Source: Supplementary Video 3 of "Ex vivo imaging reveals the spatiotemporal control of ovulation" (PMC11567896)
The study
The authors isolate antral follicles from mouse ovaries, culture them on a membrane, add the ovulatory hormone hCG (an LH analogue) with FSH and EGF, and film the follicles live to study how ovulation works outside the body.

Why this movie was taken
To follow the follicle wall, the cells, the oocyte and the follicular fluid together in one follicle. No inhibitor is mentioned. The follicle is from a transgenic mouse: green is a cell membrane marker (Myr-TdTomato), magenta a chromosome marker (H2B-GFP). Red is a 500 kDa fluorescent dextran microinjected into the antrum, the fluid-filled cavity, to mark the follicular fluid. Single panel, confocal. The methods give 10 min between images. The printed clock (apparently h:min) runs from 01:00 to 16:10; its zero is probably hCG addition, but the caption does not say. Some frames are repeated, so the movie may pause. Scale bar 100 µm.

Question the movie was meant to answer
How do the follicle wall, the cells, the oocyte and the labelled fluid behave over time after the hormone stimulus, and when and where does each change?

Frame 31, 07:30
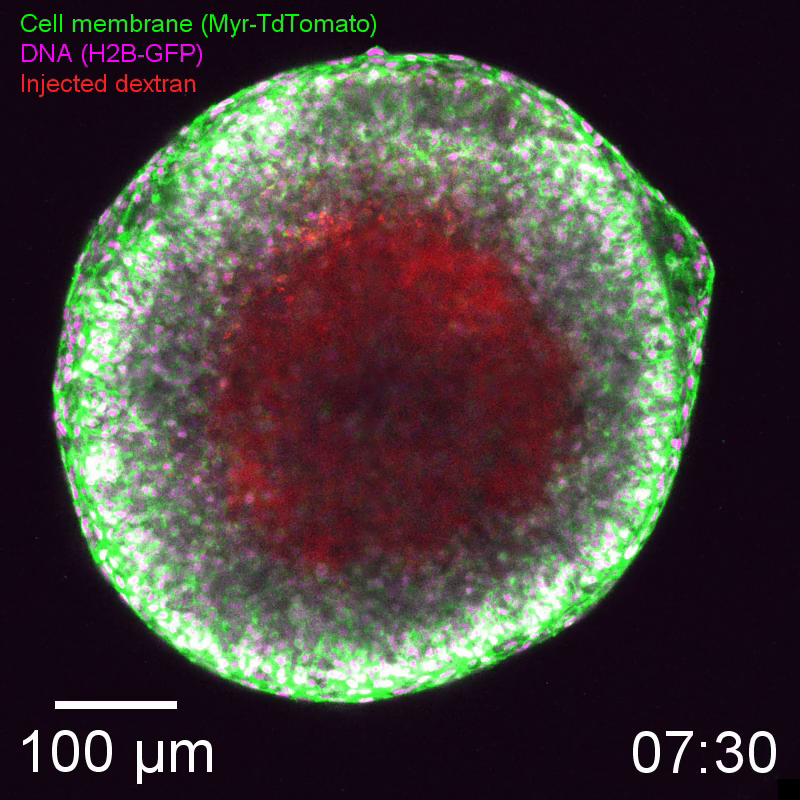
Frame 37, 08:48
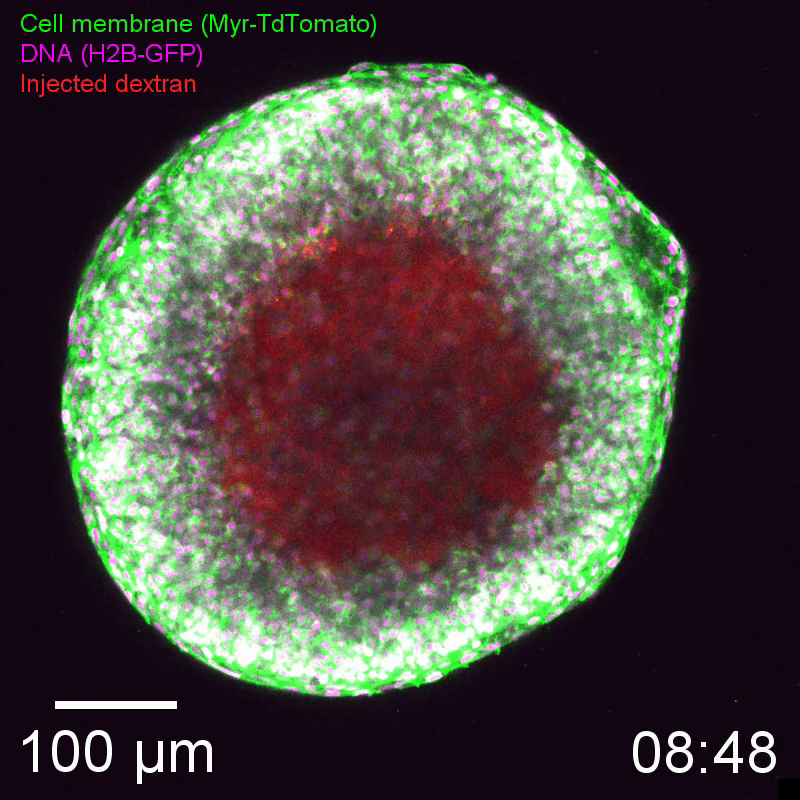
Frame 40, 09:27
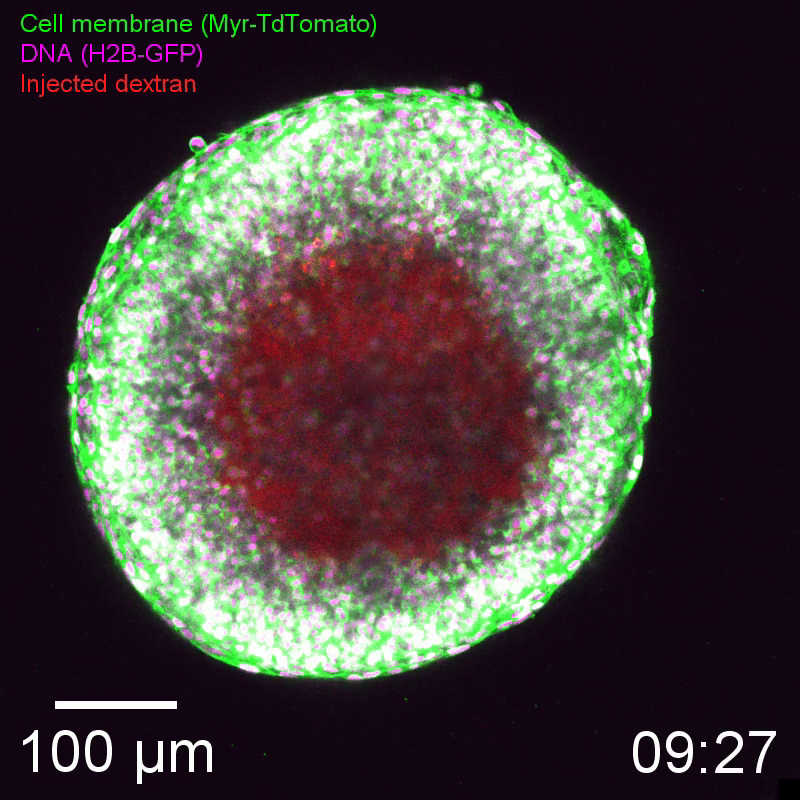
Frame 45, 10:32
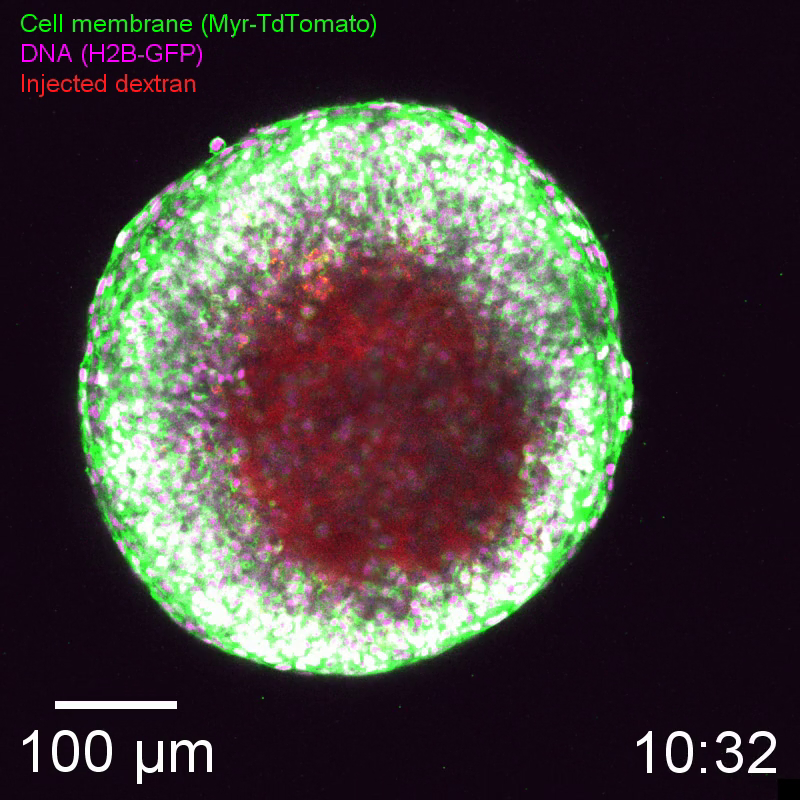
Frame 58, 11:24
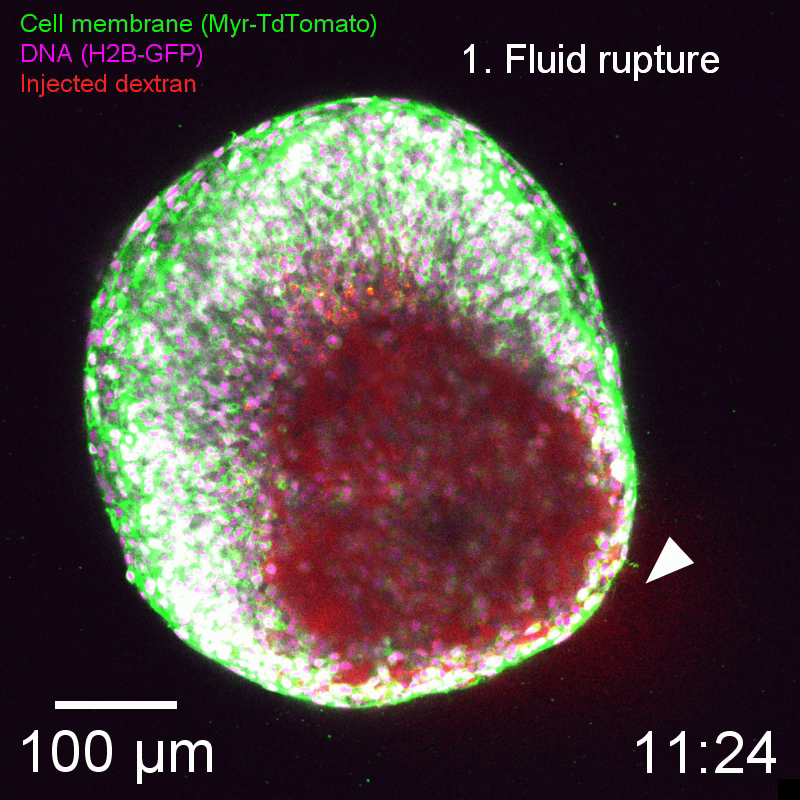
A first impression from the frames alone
The follicle contracts for about three hours while sealed to large dextran. Seen: the section narrows from about 537 to about 470 µm between about 07:30 and 10:32, with the wall drawing in on all sides and the bulge flattening. Dextran first appears outside at 11:11. The dextran core narrows too, roughly in proportion, but hardly brightens. Inference: contractile outer theca squeezes out water and small solutes while the basal lamina and granulosa retain the 500 kDa dextran. Contraction would then be a pressurising step before rupture rather than recoil after it. The missing dextran concentration does not fit simple filtration. The follicle may instead lengthen along the optical axis, or the core may lose signal optically. The summary cites a report of contraction only after rupture in cultured mouse follicles (PMC12744267), so the order needs checking.

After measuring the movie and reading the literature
Follicle shrinks before it breaks, as already published
In 4 of 4 movies the cultured mouse follicle draws in before the egg leaves, and in the one follicle with labelled fluid none is seen outside until afterwards; the source paper already names, measures and explains this contraction.

First, what could not be tested: this movie shows one plane of one injected follicle, with no 3D volume, small tracer, pressure reading or drug. Fluid squeezing and pressurisation are therefore inferences here.

The shrinkage itself is real. With printed text excluded, the section falls from 229,000 to 175,000 µm² between 07:30 and 10:32, and mean diameter from 540 to 472 µm. Movement is unequal around the outline, so some drift is added. Area is lowest at frames 44-46. The 500 kDa dextran first shows outside at frame 48 (11:11); before that a ring outside the wall stays at background, and the same ring is clearly positive at frames 48 and 58. In this plane, contraction precedes leakage and is not recoil. Duration is uncertain: the movie clock advances 13 min per frame, while the methods, and Figure 5a showing this follicle, use 10 min. The interval is 140 or 182 min.

Shrinkage before egg release is seen in 4 of 4 movies, counting this one; one is a partial view. Sealing to dextran is seen in 1 of 1.

It is already published. The paper's central claim is expansion, contraction, rupture. Mean volume of 40 follicles falls from about 8 h, and blocking progesterone or endothelin signalling, myosin or ROCK reduces contraction and ovulation. The Discussion proposes that contraction adds to hydrostatic pressure and leads to rupture. Figure 5 calls the wall sealed before fluid rupture.

What remains is the dextran. Its core shrinks 28% in area but brightens only 12%, and its summed signal falls 18%. The section, however, shrinks far more than published mean volumes, which I read as falling 5-11%. At such losses, retained dextran would brighten about as much as measured. This is weak, because a processed plane cannot give concentration. A taller shape, an unusually strong contraction or an off-centre plane could explain the mismatch; the one published 3D series does not visibly grow taller. Wall nuclei pack closer here, but in Video 2 the outer wall shows the opposite.

The nearest other paper, PMC12744267, reports contraction after rupture from 2D averages of six follicles, and steady pressure from 4 to 11 h. The four movies here follow the source paper's order. The steady pressure speaks against assuming a further rise during contraction.

Verdict: a correct observation of a phase the source paper names, measures and explains. Two tracer sizes imaged in 3D would settle the small open part.

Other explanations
1. Shape change along the optical axis (taller, same volume). FOR: section -24% against a published mean volume loss of about 5-11%; mixed nuclear spacing in S2; summed core signal falls. AGAINST: population volumes do fall; the one 3D series shown, Extended Data 1c, narrows without visibly growing taller (single oblique view). As the whole explanation about 0.1; as a contributor about 0.5.
2. Drift, tilt or changed focal plane. FOR: oocyte leaves focus early, centre shifts, inward movement unequal. AGAINST: smooth shrinkage over 14 frames, bulge flattening, and shrinkage in 3 of 3 other movies. About 0.05 as the whole cause.
3. Slow large-dextran leak from 07:30. FOR: summed core signal falls 18%. AGAINST: nothing outside until frame 48, where the same ring measurement turns positive. Out-of-plane leak remains possible. About 0.1.
4. Recoil after rupture. Ruled out in this plane: area is lowest at frames 44-46 and dextran appears at frame 48.
5. Injection artefact. S1, S2 and S4, with no dextran shown, also contract. About 0.02.

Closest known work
Nearest, opened: PMC11567896 (source), same contraction, order, muscle mechanism and pressure proposal. Left as new: only the one-follicle dextran core measurement (+12% brightness, -28% area), which is not conclusive. PMC12744267 (opened in passages): cultured mouse follicles; says area contracts after rupture, from the 2D average of 6 follicles; pressure rises by 4 h and is constant at 4-11 h. Its order differs from the source paper's, and its steady pressure goes against a further rise during contraction. It acknowledges muscle-like contractions, and its reference list includes hamster work titled as pressure decreasing during smooth muscle contraction in vitro (Schroeder and Talbot 1982, not opened). PMC3999112 and PMC5429765 (abstracts only): endothelin-2 contracts the ovary and is needed for normal rupture.

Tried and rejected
First area estimates cut the follicle at text masks; replaced in a check. A fixed red threshold for the core followed dimming, not size; replaced by half-maximum of R minus B. Raw red was rejected as dextran because magenta nuclei and white overlap add red. Core nuclear density was rejected as evidence of compaction because label brightness rises; S2 wall density was mixed (outer falls, inner rises). A first S2 run failed and was repeated in a check. 3D lengthening could not be tested from one displayed plane. Early S1 areas jump between frames by threshold, so only the smooth fall from frame 41 is used.

